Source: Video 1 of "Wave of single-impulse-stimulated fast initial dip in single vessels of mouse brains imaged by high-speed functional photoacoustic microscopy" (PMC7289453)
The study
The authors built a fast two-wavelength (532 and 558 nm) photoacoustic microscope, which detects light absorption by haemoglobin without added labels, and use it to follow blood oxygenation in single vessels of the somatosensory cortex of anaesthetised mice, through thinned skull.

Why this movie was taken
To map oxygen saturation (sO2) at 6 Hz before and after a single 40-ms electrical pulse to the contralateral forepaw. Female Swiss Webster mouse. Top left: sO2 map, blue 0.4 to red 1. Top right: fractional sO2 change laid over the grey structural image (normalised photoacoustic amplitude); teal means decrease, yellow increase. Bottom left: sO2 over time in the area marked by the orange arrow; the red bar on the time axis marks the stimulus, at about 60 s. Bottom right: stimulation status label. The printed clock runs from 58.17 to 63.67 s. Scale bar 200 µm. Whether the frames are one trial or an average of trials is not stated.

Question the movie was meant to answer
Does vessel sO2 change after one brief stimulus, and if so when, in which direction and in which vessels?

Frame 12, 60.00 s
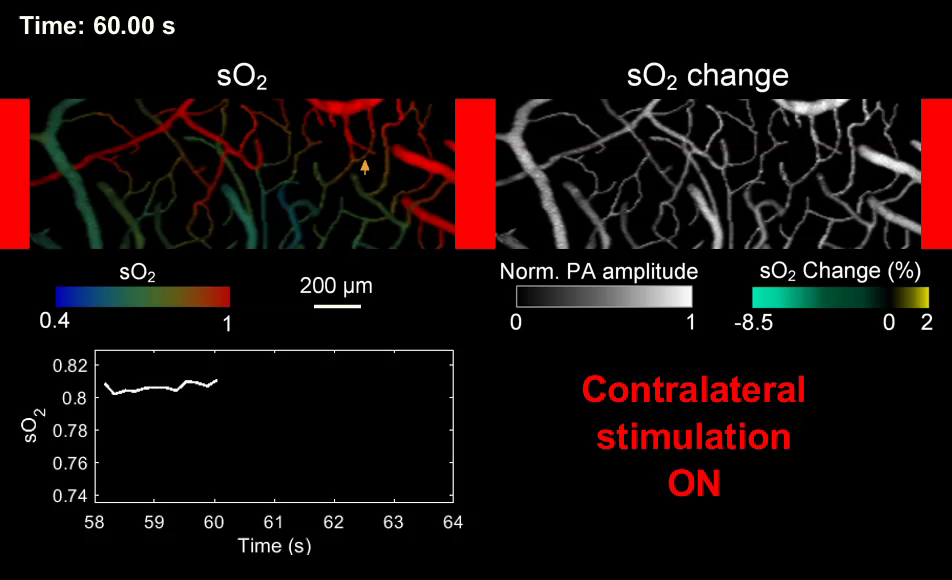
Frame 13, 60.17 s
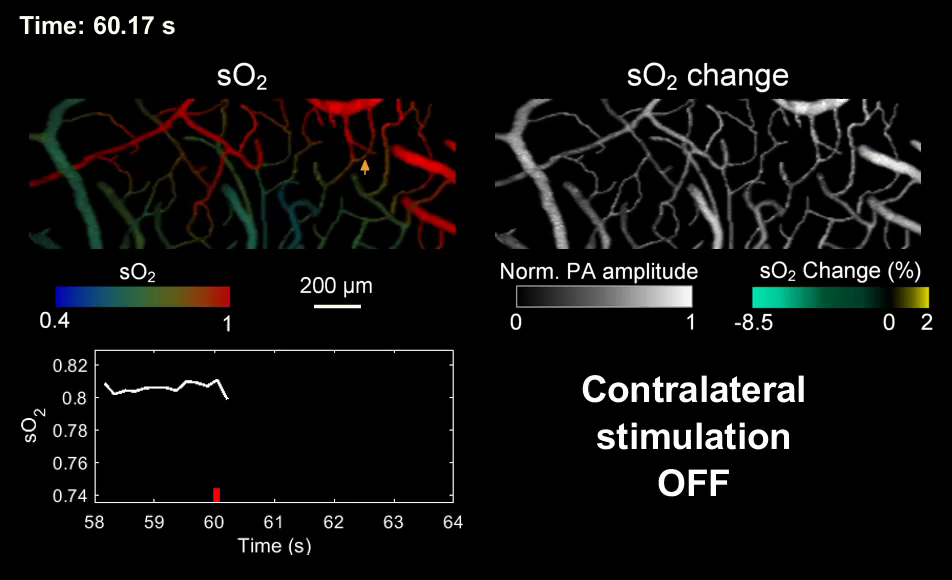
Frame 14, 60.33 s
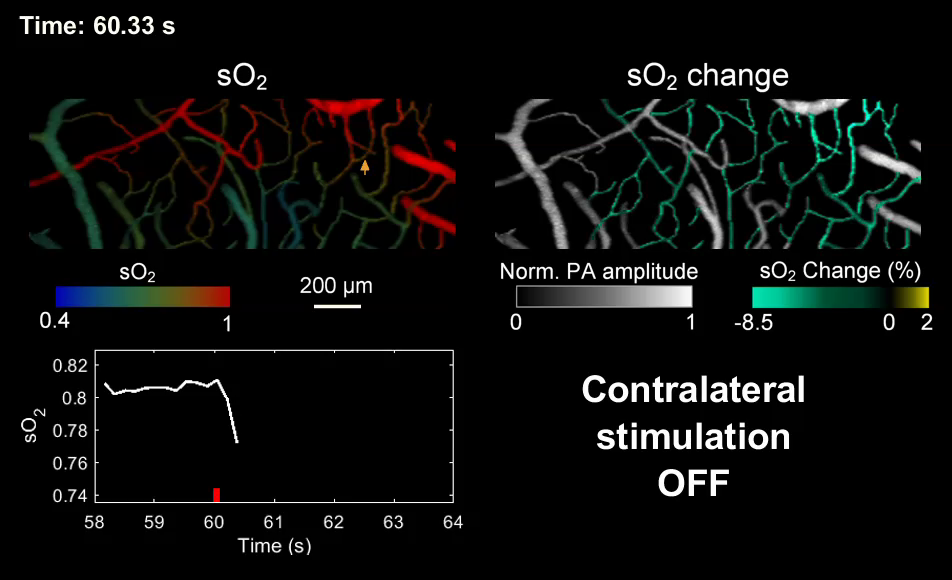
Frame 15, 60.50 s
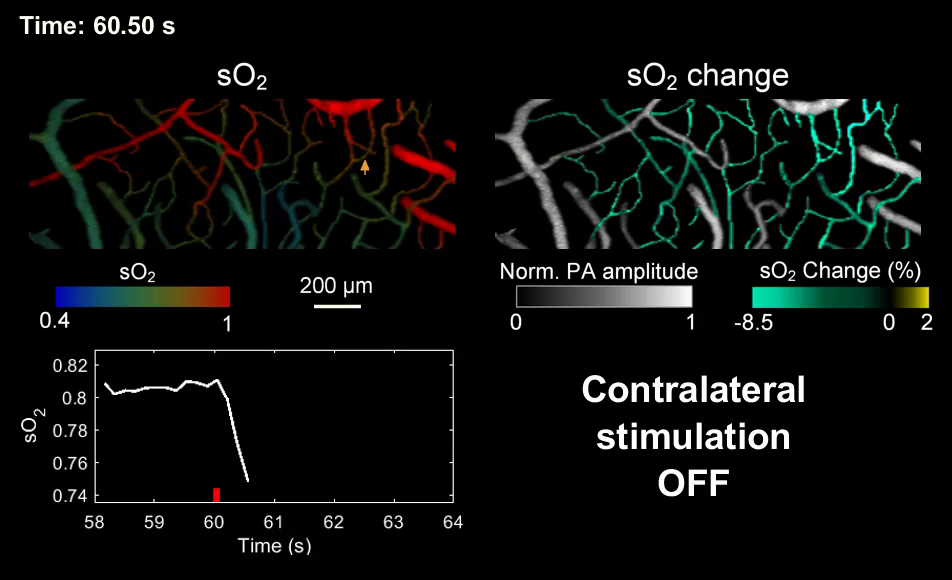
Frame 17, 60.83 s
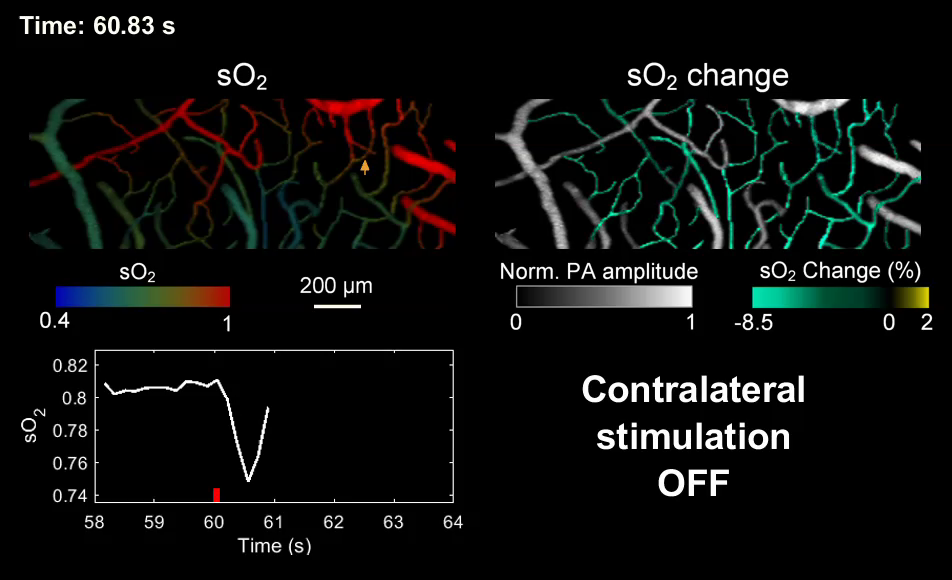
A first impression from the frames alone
The dip is very large for one 40-ms pulse: it needs about a third more extraction per unit flow, reached within 0.5 s. Seen: the branch falls from about 0.811 to 0.748 in 0.5 s and is back by 1.0 s. Inference: if inflowing blood is near full saturation, upstream blood has normally given up about 0.19 by this point but about 0.25 at the trough. The ratio of oxygen use to flow would then have to rise by roughly a third, or flow would have to fall by about a quarter, or some mixture. Blood sampled at 0.5 s can have met the raised demand for at most 0.5 s, so the true change could be larger. From established knowledge, tissue oxygen also buffers a sudden rise in demand, which makes so fast a drop harder to get from respiration alone. A brief arteriolar constriction or red-cell slowing therefore deserves equal standing with a metabolic dip.

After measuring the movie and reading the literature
Large oxygen dip is real, also present upstream
After one brief paw pulse a fine brain vessel loses about 6 points of blood oxygen saturation within half a second, but both small arteries next to it lose oxygen in the same frames, so the loss need not arise in that vessel; its cause, extra oxygen use or slower flow, was not tested.

First, what is missing. Nobody measured red-cell speed, tissue oxygen or small-vessel diameter here, so the choice between more oxygen use and less flow cannot be made from this movie.

The observation stands. In the one traced vessel, saturation falls from 0.811 to 0.750 by the frame at 60.50 s, and is about 0.80 at 61.0 s. Scatter before the pulse is about 0.003. The size survives averaging over five mice (Fig. 5b), so one of the first reader's refuters failed. The text reports no dip on ipsilateral stimulation, which argues against a motion or electrical artefact.

The arithmetic is right for the whole path from saturated blood: loss rises 1.32-fold. As a statement about the branch it is weak. Both arterial segments flanking it (2 of 2) dip in the same frames, and 12 of 26 thin high-saturation segments do so across the field, against 0 of 9 wide trunks. The paper's averaged arterioles dip too, by 3.5-5.5%. With an inlet falling 3.5-7%, the local rise shrinks to between +14% and none. Against this: the saturation map shows feeder dips of only about 2-5% where the change panel shows 7-8%; 14 of 26 high-saturation segments show no colour; and in Fig. 2b another vessel's inlet barely changes while the gap builds over 75 um. So import is possible, not established.

The fractional dip is similar across resting saturations (rho -0.27, p 0.20, 24 segments). A single steady rise in use per flow predicts much larger dips at low saturation. Short blood exposure could account for part of that, and the colour scale saturates.

Could respiration alone do it? A rough transport model says not easily: quadrupled use for 0.35 s gives at most 5.4 points, with local anoxia; a 35-40% flow cut gives about 5-7 points if transit is short. Constants were assumed; hyperaemia and inlet dips were left out. This supports the reader's worry without proving it.

Equal standing for constriction is not supported. Forced arteriolar constriction begins at about 266 ms and recovers over many seconds, whereas this dip starts at 0.13 s and ends by one second; capillary HbT shows no prior fall. Red-cell slowing without constriction stays open.

The dip, its averages, the arteriolar dips and the remark on unusual amplitude are already in the source paper. New here is only the budget check. The decisive test is red-cell speed with sO2 in feeder and branch together, as a later instrument permits.

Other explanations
1) Arteriolar constriction, about 0.05. For: modelled flow cuts of 35-40% gave about 5-7 points with quick recovery for transit up to 0.3 s. Against: optogenetically forced constriction has 266 ms latency (95% CI 109-423), 0.6 s to 25% of peak, and recovers over many seconds, while this dip starts at 0.13 s and ends by 1 s; capillary HbT does not fall first; the paper reports only dilation, but small-vessel diameters were unresolved. The latency interval alone just overlaps 0.13 s. 2) Red-cell slowing without constriction, about 0.2 as contributor. For: unmeasured; flat HbT does not exclude it. Against: no known trigger; awake capillary speed rose before sO2 in another preparation, slowly sampled. 3) One uniform use/flow change everywhere at steady state: not supported. It predicts the fractional dip to grow strongly as resting sO2 falls; among 24 teal segments with S0<0.97 the trend is weak, rho -0.27, p 0.20. The matching rho of 0.96 between S0 and loss factor is not independent evidence, because a nearly constant dip forces it. Limited exposure time could weaken venular factors under this rival. 4) Common spectral, motion or electrical artefact, about 0.05: only about a 4% rise in 558-nm signal is needed, but 0 of 9 trunks respond, troughs propagate and ipsilateral stimulation gives none. 5) Masking, thresholding, saturation of the -8.5% colour scale or clipping at 1.0 making arterial dips look too large, about 0.25: the panel and the sO2 map disagree about twofold.

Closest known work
Nearest: PMC7289453 (source, opened in full): same dip, size, averages and arteriolar dips, attributed to neuronal oxygen use. Left as new: only the budget arithmetic, the segment count and the point that feeder dips undercut a local reading. PMC10248142 (opened, matching passages): initial dips dominated by an HbT fall; differs, since capillary HbT here is flat then rises. PMC13490390 (opened in part): single-red-cell oxygenation with speed in awake mice, speed rising before sO2; the needed measurement, different stimulus, about 2.5 Hz, no dip in passages read. PMC9481242 (opened in part): kinetics of forced constriction. PMC4549327 (abstract only): pO2 dips near arterioles in seizures. Searches found no paper with this budget; coverage is open-access only.

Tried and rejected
Absolute sO2 from hue in thin vessels (0.88 against 0.81). Loss factors for S0>=0.95 (median 3.5): unusable, since they divide by a clipped, tiny loss with a floor I set. The rho of 0.96: built in by a near-constant dip. Panel brightness as exact amplitude: approximate, saturating at -8.5%, and some segments are not coloured at all. Compartment factors 2.13/1.33/1.24/1.14 use resting sO2 values I assumed. bigV hue at frame 12 was disturbed by the red bars. An early idea that Video 2's scale conflicts with Video 1 was wrong (22-px bar gives 1.86 mm).

